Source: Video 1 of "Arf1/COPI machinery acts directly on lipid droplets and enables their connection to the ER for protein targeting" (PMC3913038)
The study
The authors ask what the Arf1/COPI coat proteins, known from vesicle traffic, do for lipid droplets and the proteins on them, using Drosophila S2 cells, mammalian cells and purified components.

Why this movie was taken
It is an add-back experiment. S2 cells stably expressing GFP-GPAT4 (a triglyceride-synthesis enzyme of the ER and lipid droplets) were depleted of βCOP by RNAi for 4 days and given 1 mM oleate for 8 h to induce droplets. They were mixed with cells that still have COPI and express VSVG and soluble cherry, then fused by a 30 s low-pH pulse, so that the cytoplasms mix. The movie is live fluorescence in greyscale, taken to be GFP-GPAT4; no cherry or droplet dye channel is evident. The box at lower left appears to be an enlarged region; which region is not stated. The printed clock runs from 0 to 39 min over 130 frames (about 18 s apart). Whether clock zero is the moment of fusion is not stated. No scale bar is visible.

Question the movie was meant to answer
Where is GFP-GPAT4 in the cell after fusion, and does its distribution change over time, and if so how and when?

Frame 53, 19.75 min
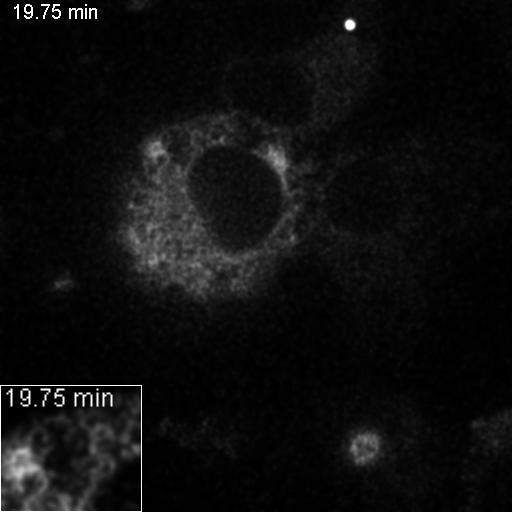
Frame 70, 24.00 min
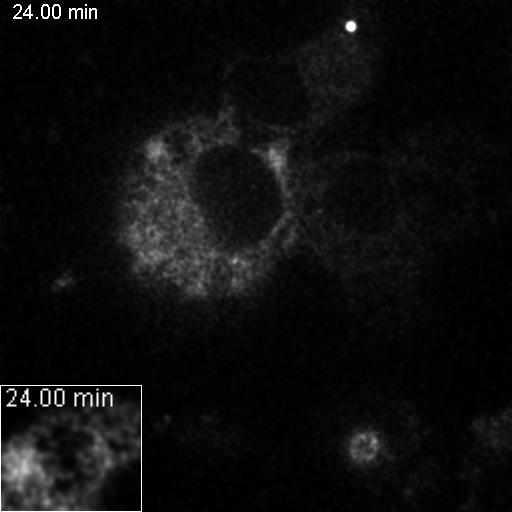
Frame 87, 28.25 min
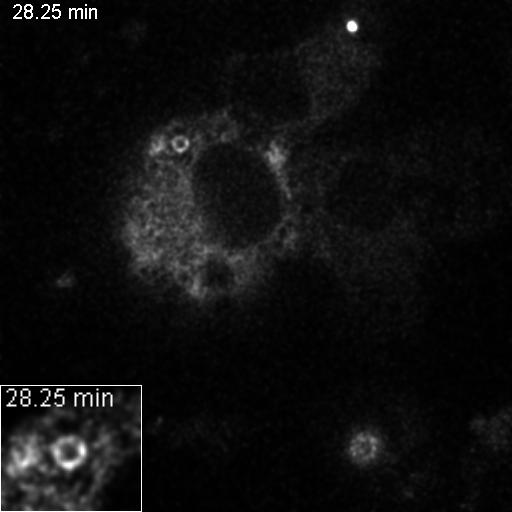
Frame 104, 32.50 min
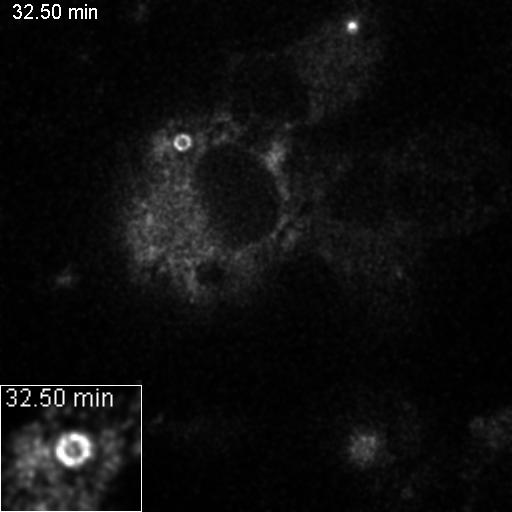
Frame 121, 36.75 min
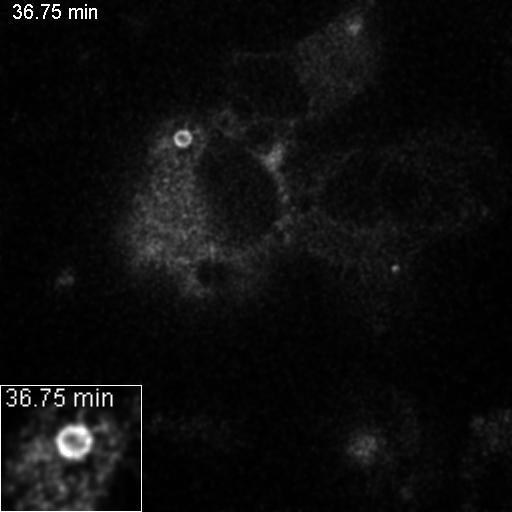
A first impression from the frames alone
GPAT4 loads one droplet within minutes, about 20 min after ER sharing begins. Seen: a closed thin ring stands at 27.0 min, brightens at one radius until about 31 min, then levels off. GPAT4 was already visible in the partners from about 5-8 min. Established: COPI permits GPAT4 targeting through ER-droplet bridges. Inference: the slow step is a rare permissive event at a single droplet, such as bridge formation after surface remodelling, and the diffusion that follows is fast. The long lag could instead reflect slow spread of COPI or the need for a threshold amount.

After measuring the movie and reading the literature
Enzyme coats one droplet abruptly after a delay
In one fused cell, one fat droplet site shows no detectable coat for about 20 minutes after the cells join and then gains a ring of a fat-making enzyme within about four minutes, which is the very event the source paper already shows and times.

Untested first: one plane, no droplet dye and no COPI signal, so nothing here tests why the droplet waits. The claim covers 1 of 1 clear ring, in one fused cell.

The experiment restores COPI by fusing a GFP-GPAT4 cell that lacks it to cells that have it. A dark space lies beside a dense ER patch from early in the movie. It carries no detectable ring until 26.75 min, when a faint closed ring appears. I checked what 'no ring' means by planting weakened copies of the final ring: 10% strength was found in 23 of 30 frames, 20% in all 30, and 5% in only one. A faint early coat is therefore possible, and a tracked measure does creep up by about 3% of the final value over 16 minutes. The main rise is abrupt and levels off near 31 min, with a time constant of 1.6-2.5 min depending on correction for ER dimming. GFP was clear in the upper partner from about 5 min, so the lag was about 22 min; the right partner filled later.

Focus is the main worry, as an isolated body dims steadily. Yet from the first frame the ring is sharp with a dim centre, whereas a blurred ring would look filled or spread, and the surrounding ER changes neither position nor sharpness. That blur is a crude model, so focus entry is unlikely rather than excluded.

Quick filling after the ER connects fits the trace. That the delay is a rare single event is not shown: slow surface change to a tipping point, or slow COPI build-up, would look the same.

The source paper already reports all of the observation: a variable lag of 1-25 min, then targeting with a time constant of 3.6 +/- 1 min, and filling limited by diffusion once bridges exist. Its Figure 2C images match frames 80, 81, 83 and 87 of this droplet by eye. One plotted trace turns up at about 26 min, though my intensities differ from its plotted values, so that link is inference. Only 3 of 9 plotted experiments show so long a lag, so this droplet is not typical. A later paper using fusion links most loading droplets to ER exit sites. The only other movie is cell-free and cannot test repeats.

What is left is a question, whether lags are exponential and independent of fill time, and not a finding of this movie.

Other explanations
(1) Gradual surface change (phospholipid removal) to a tipping point, then abrupt loading: fits the paper's Figure 5-6 argument (text only read) and the small pre-onset creep; same trace expected. About 35%. 
(2) Slow spread or threshold of COPI. For: the right partner fills slowly. Against: the paper says the pool equilibrates rapidly, but COPI was not imaged here. About 22%. 
(3) An already coated droplet entering focus. For: one plane; an isolated body dims steadily, 51 to 23, by drift or bleaching; the first fitted radii are slightly large. Against: blurring the final ring in the plane (a crude stand-in for defocus) predicts a filled or spread disc, with centre at least as bright as rim at blur 4 px and more; the real difference image shows a sharp ring with a dim centre from the first frame (7 against 31 in frame 82) and nothing beyond about 12 px until frame 87. ER sharpness and position do not change. Confocal sectioning could still hide a blurred disc, so not excluded. About 8%. 
(4) Splice, display or bleaching artefact. Against: no jump between frames and the ring brightens while the ER dims. Under 2%. 
Remaining about 3%: other.
The rare-event version is 30%.

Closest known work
PMC3913038 (opened): nearest known, the same droplet with lag, tau and bridge-plus-diffusion reading. Left over: only the untested idea that the lag is one rare event. 
PMC9481466 (opened, passages): nearest independent paper; fusion rescue of Tango1 depletion, rapid GPAT4 enrichment on a subset of droplets, about 69% with a Sec23 focus. Differs in the depleted factor; no lag distribution in passages read. 
PMC13278972 (opened, passages): GPAT4 mobility on ER and droplets; no add-back lag in passages read. 
PMC12687448 (search result only): review. Wilfling et al. 2013: not opened; quoted by the source as seeing rapid targeting at a droplet long without the enzymes.

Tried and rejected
Chance ring in the ER mesh (whole-cell score); frame splice; linear and sigmoid fills; focus entry (radius, sharpness, blur simulation), made unlikely but not excluded. 0 of 3 other bright bodies (about 13, 32-33 and 37.5 min) were counted as loading droplets: the top one saturates and later blurs, the right one is unresolved, the left one may drift into focus. The low dark hole stays uncoated to 39 min but may be a vacuole. The first tracker was off-site before frame 80 and its baseline creep was discarded; a patch-tracked repeat replaced it. Fixed-position values after frame 88 were discarded because the ring moves.

